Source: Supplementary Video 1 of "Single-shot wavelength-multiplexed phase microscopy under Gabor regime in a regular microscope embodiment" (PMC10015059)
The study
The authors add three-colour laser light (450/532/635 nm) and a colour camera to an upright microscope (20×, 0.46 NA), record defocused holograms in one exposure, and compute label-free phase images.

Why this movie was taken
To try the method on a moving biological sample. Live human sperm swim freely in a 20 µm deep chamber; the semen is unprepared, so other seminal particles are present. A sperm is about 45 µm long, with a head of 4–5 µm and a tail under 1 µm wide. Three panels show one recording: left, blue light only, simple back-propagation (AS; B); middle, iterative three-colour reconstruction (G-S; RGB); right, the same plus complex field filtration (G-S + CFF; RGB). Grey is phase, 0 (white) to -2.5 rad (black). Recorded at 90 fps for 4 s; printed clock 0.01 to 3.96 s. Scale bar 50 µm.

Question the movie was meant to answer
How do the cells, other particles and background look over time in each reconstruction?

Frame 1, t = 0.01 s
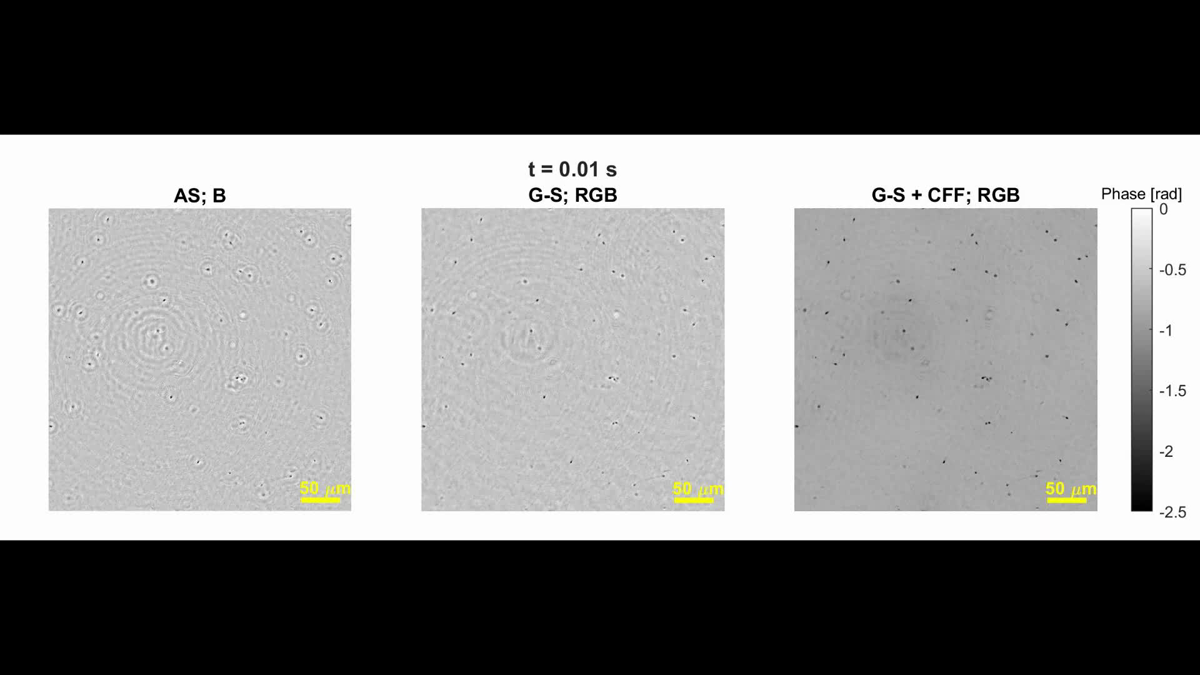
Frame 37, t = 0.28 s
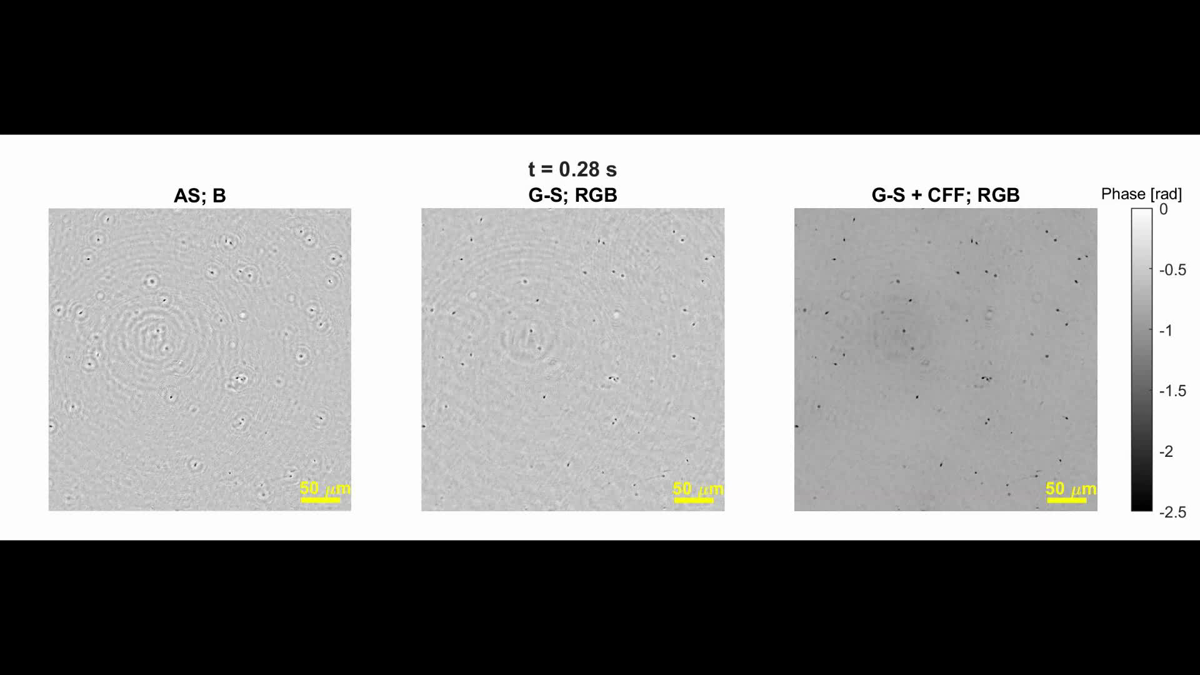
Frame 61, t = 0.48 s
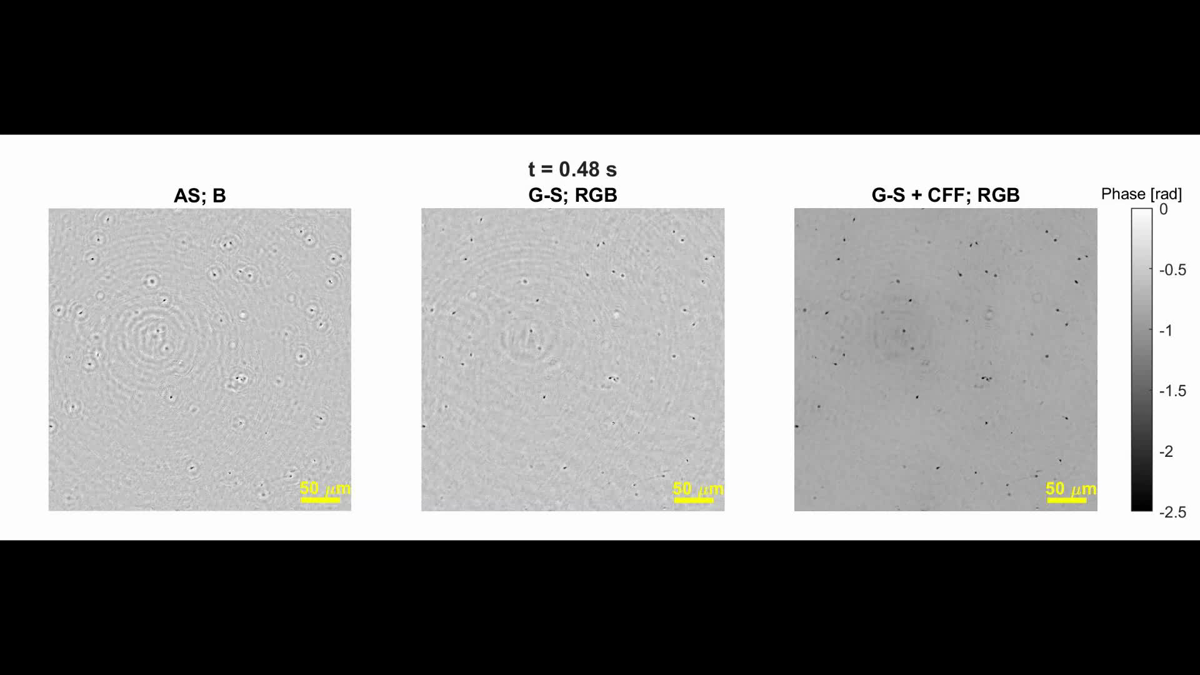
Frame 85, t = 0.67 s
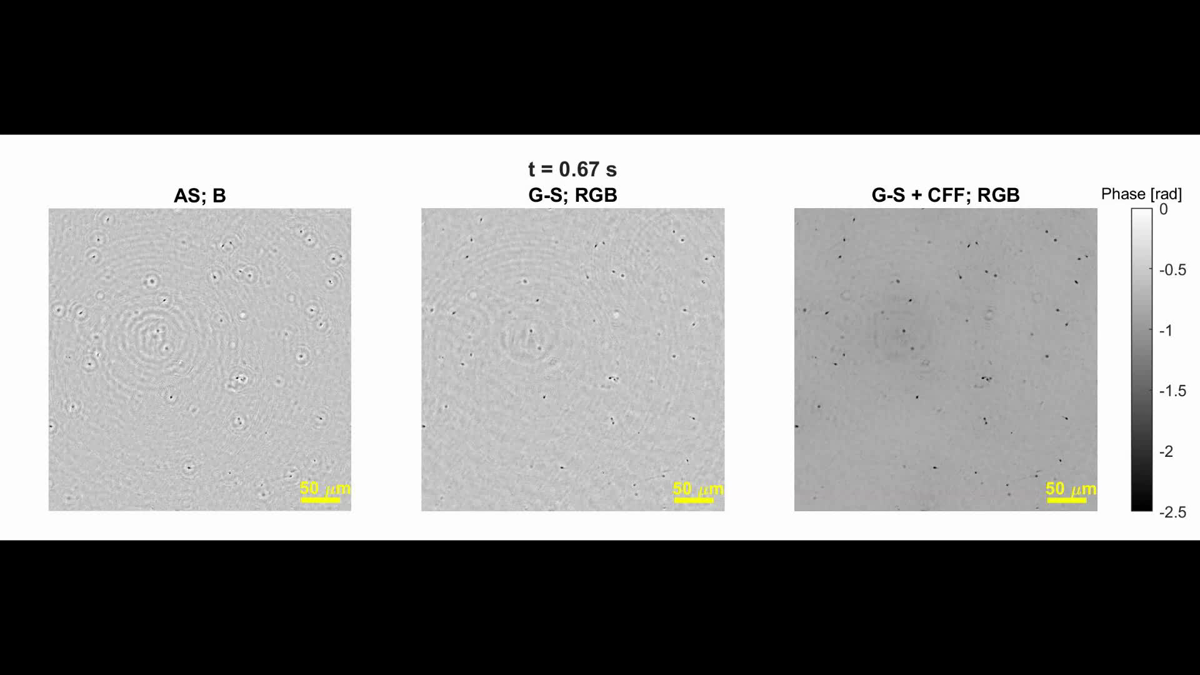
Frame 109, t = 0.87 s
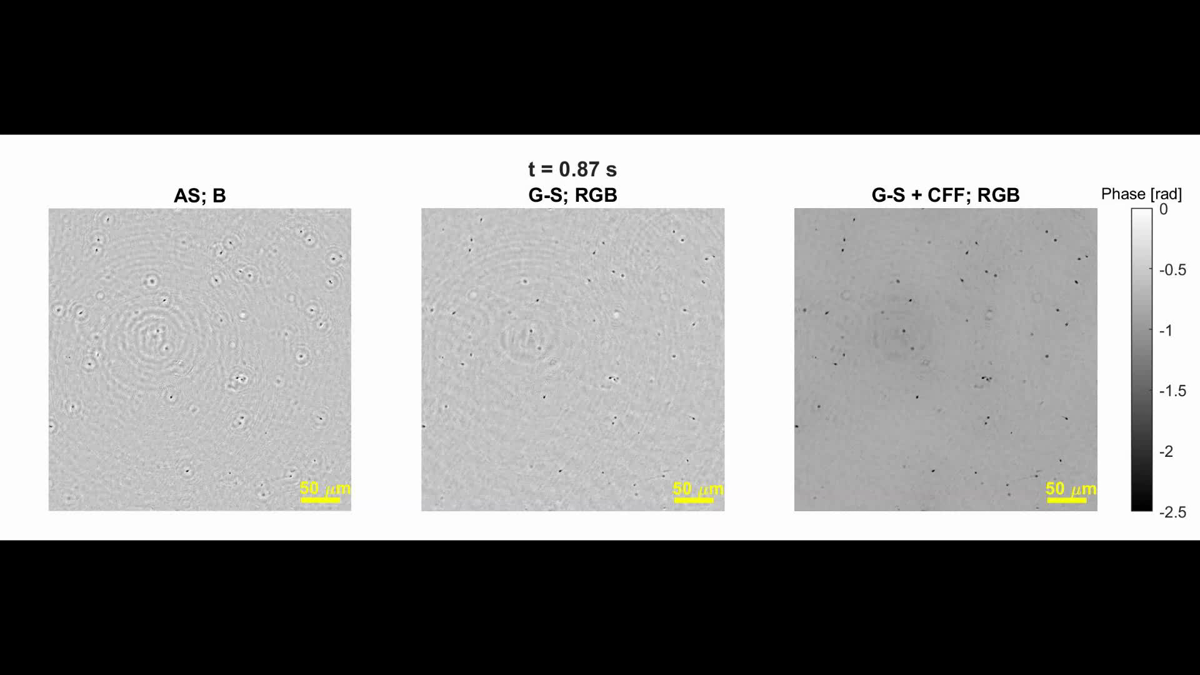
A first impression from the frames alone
The slower sperm follows most of one tight circle, smaller in radius than its own length. Frames: the head heads toward the stationary pair, runs beside it, swings away, then heads almost back along its first course. Read together from the close-ups, its positions fit one circle of roughly 17-21 µm radius (my estimate, good to a few µm), with perhaps 240-260 degrees of arc covered in 4 s. The notes treat it as a progressive cell that turns; a near-closed orbit with a radius under half the 45 µm cell length is a different motility class. Established: an asymmetric, nearly planar beat gives circling, and rolling straightens the mean path. Inference: this cell has a strong steady beat asymmetry and little or no full rolling, from calcium state, a bent midpiece or wall contact. The faster neighbour in the same fluid follows a much wider arc, so the cause is probably specific to the cell. At this rate it would return near its start about 1.5 s after the movie ends.

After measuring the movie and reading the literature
A sperm cell swimming in a tight circle
One slow human sperm, of five moving cells tracked in this 4-second film, follows about two thirds of an uneven circle roughly 20 micrometres in radius, less than half its own length; circling of this sort is familiar in sperm and its cause cannot be seen here.

The cause of this path cannot be tested here: the tail waveform, rolling and height above the wall are not resolved for this cell. What can be tested is the path.

The first reader saw a slow sperm bend round most of a small circle. It is there, in 1 of 5 tracked movers. The head can be followed through all 494 frames; the fitted radius is 20.3 µm and the arc 248°. The second video gives the same numbers, but it is the same recording. Drift is under 0.3 µm and the neighbouring head is never closer than 19 µm, so neither drift nor a swapped identity makes the curve.

The circle is approximate. The first half of the track predicts the second to 1.6 µm, but the last half, radius 17 µm, misses the start by 5 µm. The reader's own refuter, curvature changing sign, partly bites. In 0.6 s windows sign changes are what head wobble would give. In 1.0-1.2 s windows they exceed those of a perfect circle wobbling like the straightest cell. Only at 1.5 s do they vanish. The turning rate ranges over 46-79°/s. Still, the turning is sustained: every 1 s window turns the same way, and the total is about four times a random-turning spread set by three other cells. I keep a tight, uneven arc of radius 17-21 µm, and drop a steady circle.

Three other cells cross the field on wider or straighter paths; a fifth wanders. The loop cell travels at 23 µm/s along its path, like the bottom cell, but makes only 8.5 µm/s of net progress. One measurement speaks against a cause confined to this cell: the faster neighbour also turns in the same sense in every window.

Literature offers a natural cause. Bovine and mouse sperm that do not roll swim in circles (PMC8387022; PMC4354980). Yet human sperm in thin fluid were all seen to rotate (PMC10729817), so missing rolling would need viscous semen or an altered cell, neither measured. Calcium, midpiece bend and wall contact remain guesses.

Scale matters: the radius is under half a cell length only if the bar is right. The ring pattern's position supports the bar; otherwise the radius is about 28 µm.

Closure is a prediction: 112° remain, about 1.8 s at the mean rate.

The source paper's sperm section, discussion, legends and Figure 7 report no trajectory. Circling is a known sperm gait; what is new is one cell's numbers.

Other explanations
1. Rolling sperm with a wall-induced chiral drift: about 17%. For: the faster neighbour turns in the same sense in every 1 s window and the chamber is 20 µm deep. Against: the other two crossing cells show no fixed sense (63% and 43% of windows); 20 µm seems very tight for this (inference; no radius for rolling human sperm was found).
2. A long irregular turn that only resembles an orbit: about 15%. For: unclosed arc, uneven turning, and the last-half circle misses the start by 5 µm. Against: turn about 4 times a random-walk spread; the first half predicts the second to 1.6 µm rms.
3. Interaction with the neighbour: about 2%. For: they run 19-25 µm apart at 1.5-3.4 s. Against: the loop cell turned at 60°/s in the first second, before the approach.
4. Drift, codec steps or identity swap: under 1%.
Separate caveat, scale (under 5%): if the full 563 µm sensor field were shown instead of the bar's 400 µm, R would be about 28 µm, more than half the cell length. The ring pattern's position in Figs 5a/6b against 7a fits a central 71% crop, supporting the bar.

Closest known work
Nearest: PMC8387022 (opened, passages): bovine sperm that do not roll swim in 2D circles with curvature proportional to beat asymmetry. Same path type; differs in species and in seeing tail and rolling.
PMC10729817 (opened, passages): human; all rotate in low-viscosity medium, 36% do not in high-viscosity non-capacitating medium; reduced rolling turns progressive motion chiral. Closest in species; no radius in the passages read.
PMC4354980 (opened, passages): mouse sperm without rolling circle in 3-4.4 s tracks; sparse rolling reverses the sense.
PMC8249298 (opened, passages): human sperm near a surface roll at 7.8 turns/s on nearly straight paths; sea urchin sperm circle at 31 µm.
PMC13187331 (opened, passages): bull sperm circle at 36 ± 10 µm in viscoelastic medium with caffeine.
PMC4667638 (opened, passages): human and bull slither mode; bend asymmetry sets path curvature.
PMC5680276 (opened, passages): tethered human sperm rotate by second-harmonic asymmetry.
Left as new: only the numbers for one uncharacterised human cell in unprepared semen.

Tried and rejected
Clock-difference count of distinct frames failed at my threshold; head steps (about 300 of 494 exceed 0.02 px) and a 42-frame subsample were used instead. Fits to thirds were too short or diverged. A shared turn near 1.2-1.5 s suggested a flow pulse; residual velocity correlations ranged from -0.55 to +0.58 with mixed sign, and static objects did not move, so a common pulse was rejected. My earlier statement that the path fits a circle within ordinary wobble was too generous: it fails against the straightest cell at 1.0-1.2 s. Roll detection from head brightness (7% variation) and elongation, and beat frequency from lateral wobble, gave no clear answer and were never shown to detect a known case, so they count for nothing. Searches for a published human circling radius found none in the passages read.

